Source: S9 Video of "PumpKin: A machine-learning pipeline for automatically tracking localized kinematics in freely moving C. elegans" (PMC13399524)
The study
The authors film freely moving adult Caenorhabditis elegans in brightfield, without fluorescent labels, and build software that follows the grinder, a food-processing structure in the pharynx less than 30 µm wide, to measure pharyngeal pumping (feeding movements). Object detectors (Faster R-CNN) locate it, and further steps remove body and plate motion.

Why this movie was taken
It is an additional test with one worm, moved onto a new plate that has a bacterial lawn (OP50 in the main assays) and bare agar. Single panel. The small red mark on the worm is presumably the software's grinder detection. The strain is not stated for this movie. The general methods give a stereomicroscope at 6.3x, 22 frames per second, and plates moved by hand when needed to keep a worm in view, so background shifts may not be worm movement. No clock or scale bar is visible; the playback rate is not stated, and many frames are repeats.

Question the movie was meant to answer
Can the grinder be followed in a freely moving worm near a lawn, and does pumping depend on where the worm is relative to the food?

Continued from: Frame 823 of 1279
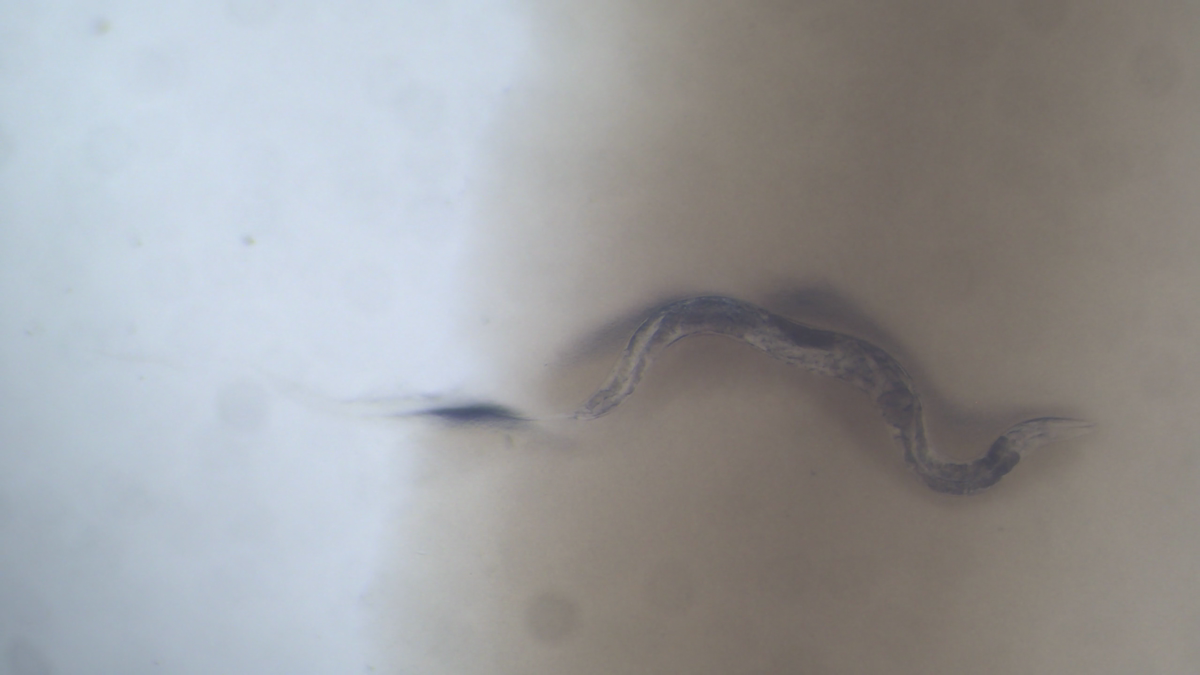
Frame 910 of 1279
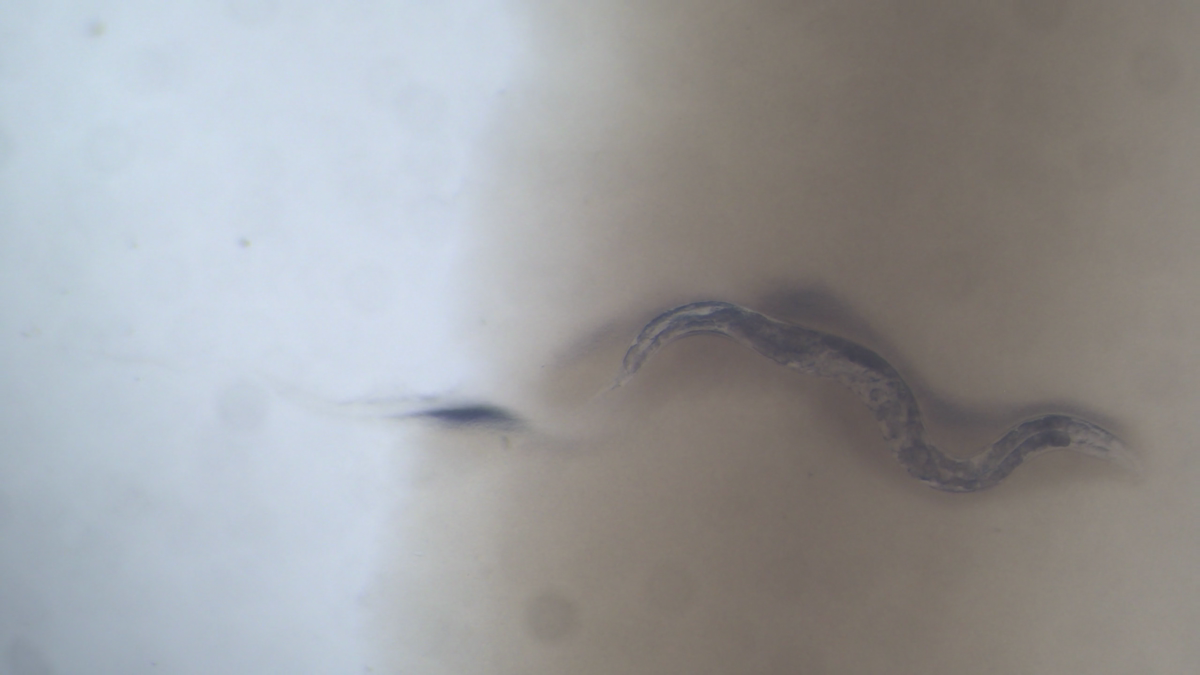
The worm completes the head reversal that had only begun in the last note, and passes the new bend back toward the trunk. The nose briefly straightens forward first, so that earlier levelling was probably a small head sweep rather than the opposite half-wave itself. Then the nose curls the other way, the pharynx follows, and finally the front of the intestine arches into a new crest. Head muscles on the newly shortening side have probably overtaken their antagonists, while the neck follows a little later. This alternation further supports ordinary undulation.

Against the debris, grinder and tail each advance by just under a tenth of a body length at a fairly steady pace, about three-quarters that of the previous interval. The older crest and trough hardly move, so the trunk slides through its curve with little slip, still travelling within food.

The mark returns early and follows the pharynx–intestine junction, then drops out twice for only a few frames as the head curls, including now. That leaves pumping unresolved, not absent.

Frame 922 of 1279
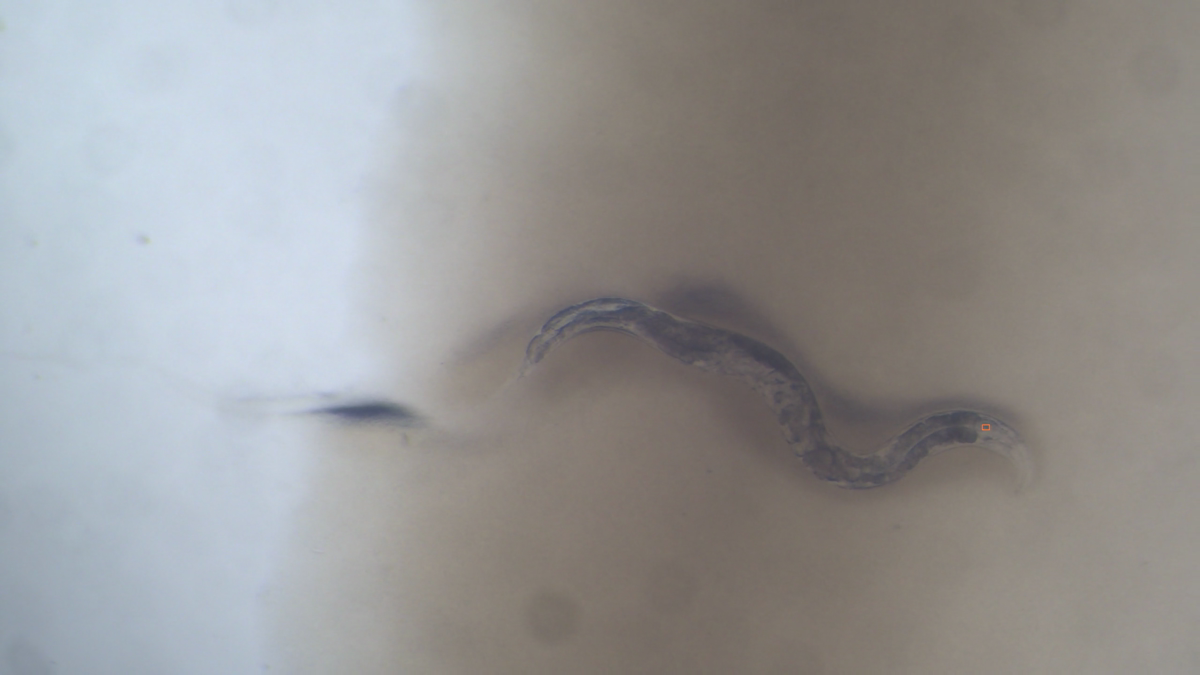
The worm deepens the head bend it was already making while its trunk barely advances. Measured against the debris and the displaced material at the margin, the older crest, trough and tail scarcely move and the grinder shifts by less than about 1% of a body length, so nearly all the apparent travel is plate movement. The nose, however, swings inward by roughly 4–5% of a body length, curling the pale pharynx further. Head muscles on the inner side are probably still shortening as the same half-wave builds, ahead of its relay into the trunk. A local sweep through the bacteria would look similar. The recent slow crawl would produce only about 1% advance in so few frames, so this is not clear evidence of a pause.

The mark is back at the pharynx–intestine junction and stays there even as the curl tightens, so bending alone does not explain the last dropout. Grinder strokes cannot be resolved at these intervals, so pumping remains unresolved.

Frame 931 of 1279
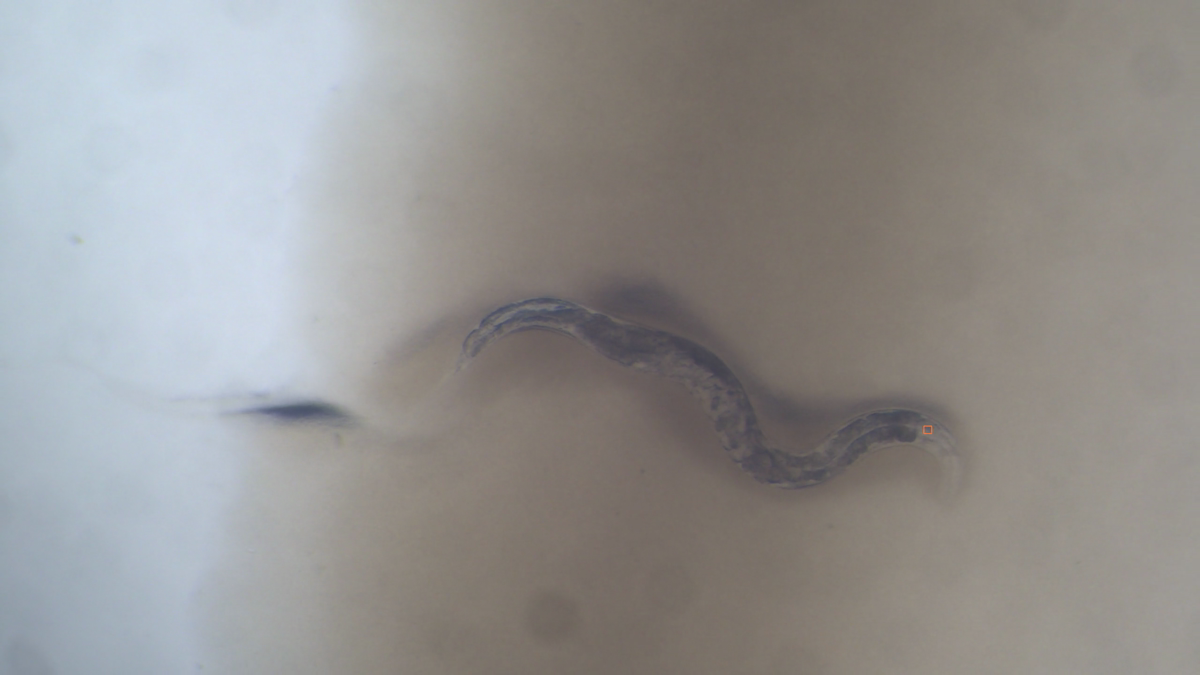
The worm has almost finished swinging its head inward, and its trunk keeps creeping forward at about the slow pace already seen on food. Nearly all the apparent travel is plate movement. Relative to the debris, the grinder advances by only about 1% of a body length and the tail by slightly less, while the older crest and trough stay essentially in place.

The nose also moves by only about 1%, mostly along the direction in which the pharynx already points, rather than sweeping farther inward as in the last interval. The head bend is probably near its peak, with muscles on the two sides close to balance before the next reversal; a brief pause while sampling bacteria would look the same. No opposite bend has begun.

The mark stays at the pharynx–intestine junction despite the tight curl and plate shift, which shows position tracking within the lawn. It does not show individual pumps, so the feeding rate remains unknown.

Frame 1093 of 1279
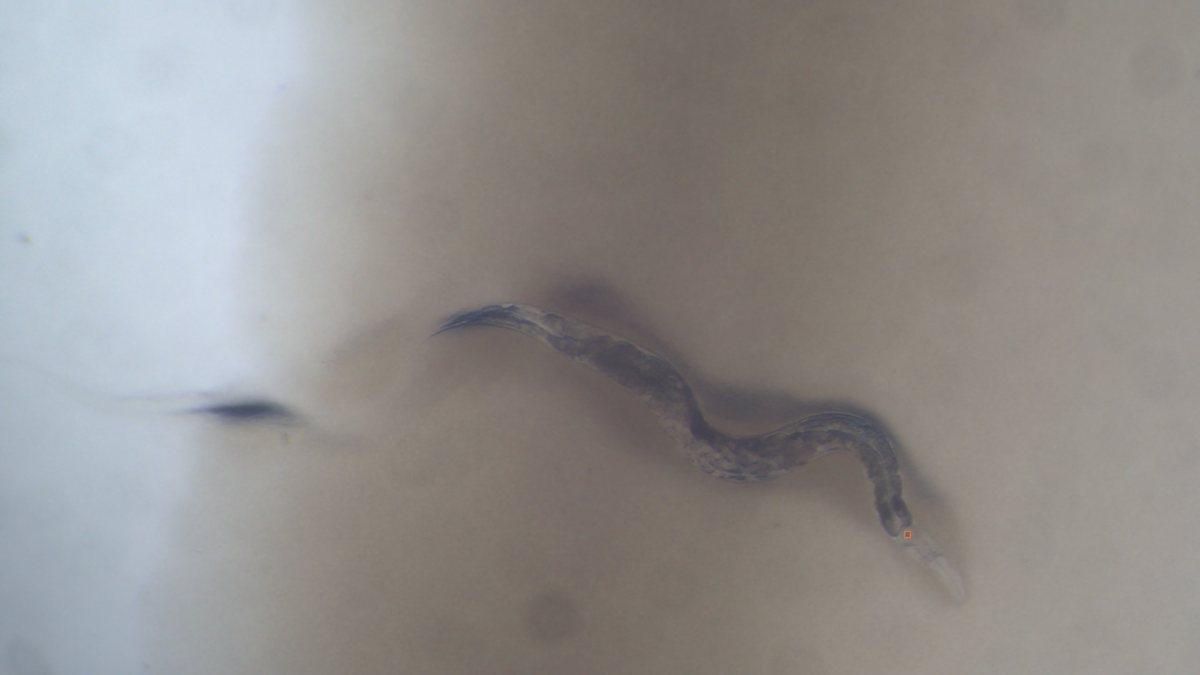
The worm carries its head bend into the trunk and then starts the opposite half-wave, so the last note's near-peak reading holds. The pharynx first advances around the inward curl and the front of the intestine follows it, enlarging the anterior crest. The nose then swings outward, and the pale pharynx now angles away from the former curl. The previously stretched head muscles are probably shortening while the neck still holds the older bend, which further favours undulation over a lasting turn.

Relative to the debris, the grinder travels about a sixth of a body length. Most of this comes early, then both it and the tail slow markedly while the nose keeps its new angle. Dopamine-dependent slowing on food or a brief feeding pause could explain this, as could repeated frames. The older crest and trough stay nearly fixed, so there is no sign of reversal.

The mark follows the pharynx–intestine junction through the bend reversal, now well inside the lawn. Pumping remains unresolved.

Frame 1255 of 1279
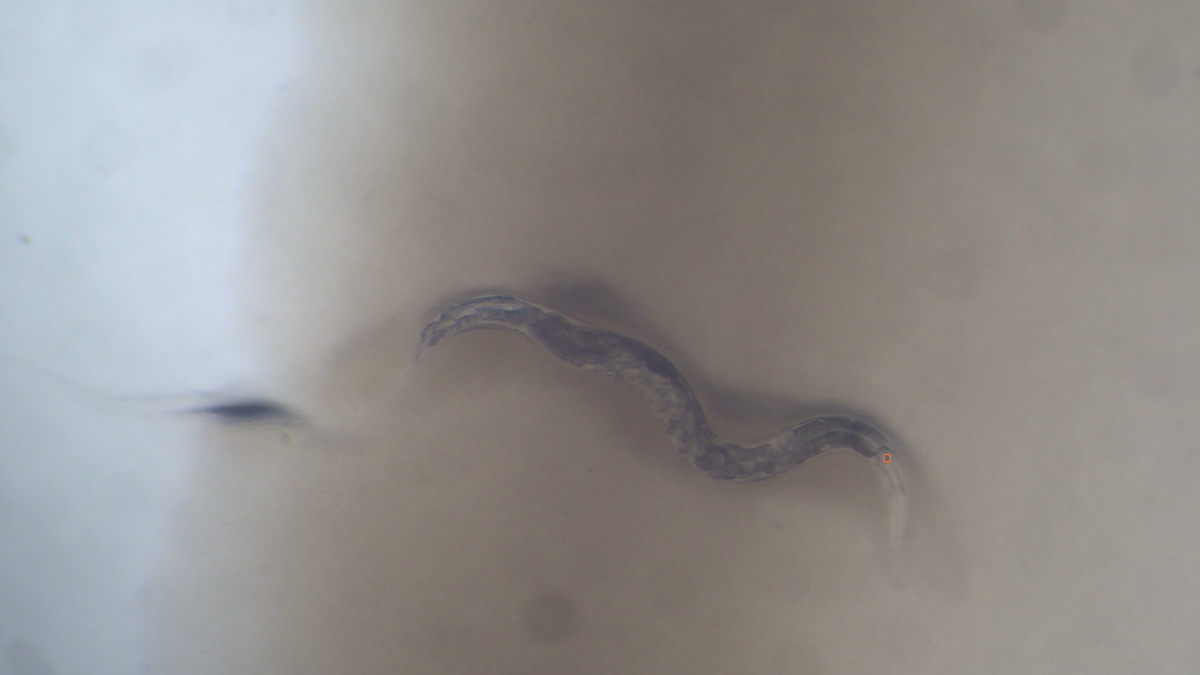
The worm backs up for the first time, retreating through its own body bends within the lawn. The plate is nearly still, yet the grinder withdraws by about a tenth of a body length overall and the tail pushes back toward the margin. The slowing in the last note may therefore have preceded this switch rather than been a simple feeding pause.

The retreat comes in two bouts. The first draws the grinder back by nearly 9% of a body length; the worm then creeps slowly forward again, regaining about half of that over most of the interval, before a second, quicker retreat at the end. The trunk holds its track, but the nose leaves its old lane, curls briefly, straightens and advances along a new line beside it, leaving a faint imprint where the head had been. The head is thus free to re-aim while the body reverses.

In other work, AVA-type command interneurons drive A-type motor neurons for backward crawling while the forward B-type circuit is suppressed; that balance is probably tipping back and forth here. Both retreats run about two or more times faster than the recent forward crawl, so drag from the bacteria alone does not set that slow pace. Short reversals fit local dwelling on food, but an unseen stimulus is possible.

The mark follows the pharynx–intestine junction through the changes of direction, a useful tracking test; pumping remains unresolved.

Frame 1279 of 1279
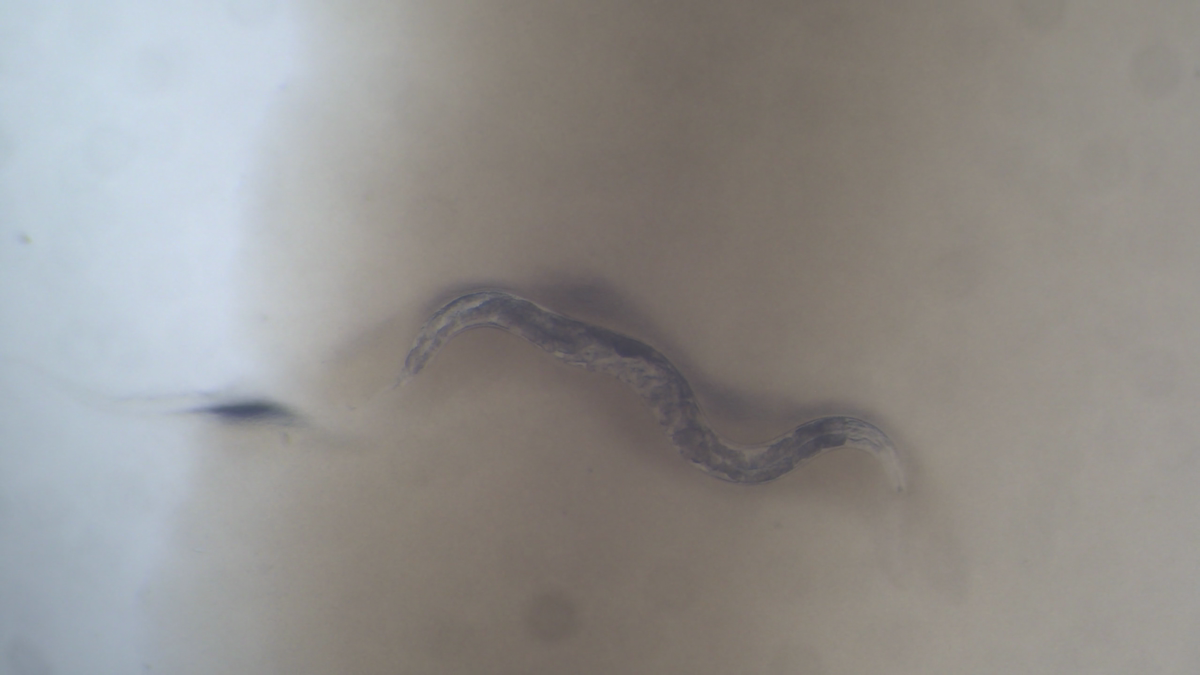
The worm continues its second retreat as one smooth backward slide, fastest at first and then slowing, with no forward recovery this time. On a still plate, the pharynx–intestine junction withdraws by about 6% of a body length and the nose by slightly more, while the tail tip pushes back toward the lawn margin. The crests and trough stay nearly fixed on the agar, so the trunk backs through its own bends and the pharynx is drawn into the anterior crest, leaving a faint imprint ahead of the nose. Bends are therefore passing from tail to head along the body, as expected when A-type motor neurons dominate. The slowing could precede another switch to forward crawling, but none is seen.

The mark follows the junction through the faster phase, then drops out although the pharynx remains visible. The movie thus shows grinder tracking, with gaps, from bare agar into food and through a reversal. At this sampling, it cannot show whether pumping changed with food.

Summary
The worm crawls by alternating dorsal and ventral muscle contraction, so body bends travel from head to tail, while a separate pharyngeal motor system drives feeding. It starts on bare agar (frame 1), crawls about two-thirds of a body length toward the lawn and slows to about a third of its pace when its nose meets the edge (about frame 145–184). The pharynx is among bacteria by frame 280, roughly half the body by 445 and all of it by 823. Within the lawn it gains only about a fifth to two-fifths as much ground per frame as on the approach, with one stall at the margin (around 445). The bending rhythm itself slows: the head turned over about every 35–40 frames on agar, but roughly every 130–260 deep in food. In other work, serotonin from NSM drives the abrupt halt at a lawn edge (PMC4743430) and dopamine, mainly from dorsal CEP neurons, slows crawling on food (PMC4872038); either could act here. Between 1093 and 1279 the worm reverses in two bouts, with a partial forward recovery between them, probably under AVA and A-type motor neurons. It backs up two to three times faster than it had been moving forward in food, so drag alone does not explain the slow crawl. Clock times are unreliable because playback rate is unstated and frames repeat.

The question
Partly. The tracking half is supported with gaps: the mark sits at the pharynx–intestine junction, where the grinder lies, on bare agar (frame 1), with the head in food (280), during sharp head bends deep in the lawn (661, 922) and through the reversal's changes of direction. In every third frame examined, it is present in about 88%: nearly always until frame 390, about half the time from 391 to 610, including a continuous loss from 478 to 523 during a sharp head curl, and about 93% afterwards. Accuracy cannot be scored without manual annotation. The pumping half is not answered: grinder strokes cannot be resolved in these sampled frames, so no rate on or off food can be given, and the gaps are concentrated around lawn entry, where a rate change would matter most. What visibly changes with food is crawling, and slowing is not evidence of faster pumping.

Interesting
1. By frame 1279 the trunk has returned to almost the pose and place it held around frames 895–922, measured against the plate. A groove in the bacteria may guide the body, or motor circuits may reproduce the wave backward. The nose, by contrast, left its old lane and opened a new one (1132–1243), so the head is not bound to the groove. Retracing by the trunk is fairly certain, the cause is not. Test: compare reversals on thin lawns, thick lawns and bare agar.

2. The worm reversed only well after its whole body had entered food. This could start local dwelling, or answer an unseen stimulus. Confidence is low with one animal. Test: film many entries for longer, with AVA calcium imaging and serotonin or PDF-signalling mutants.

3. The body wave slips and bunches at the lawn margin (280–445), then largely holds its track inside. The dense edge may load head and trunk unequally. Confidence is moderate for the slip, low for the cause. Test: compare dopamine-deficient *cat-2* and serotonin-deficient *tph-1* worms at real margins and at inert viscous ones.

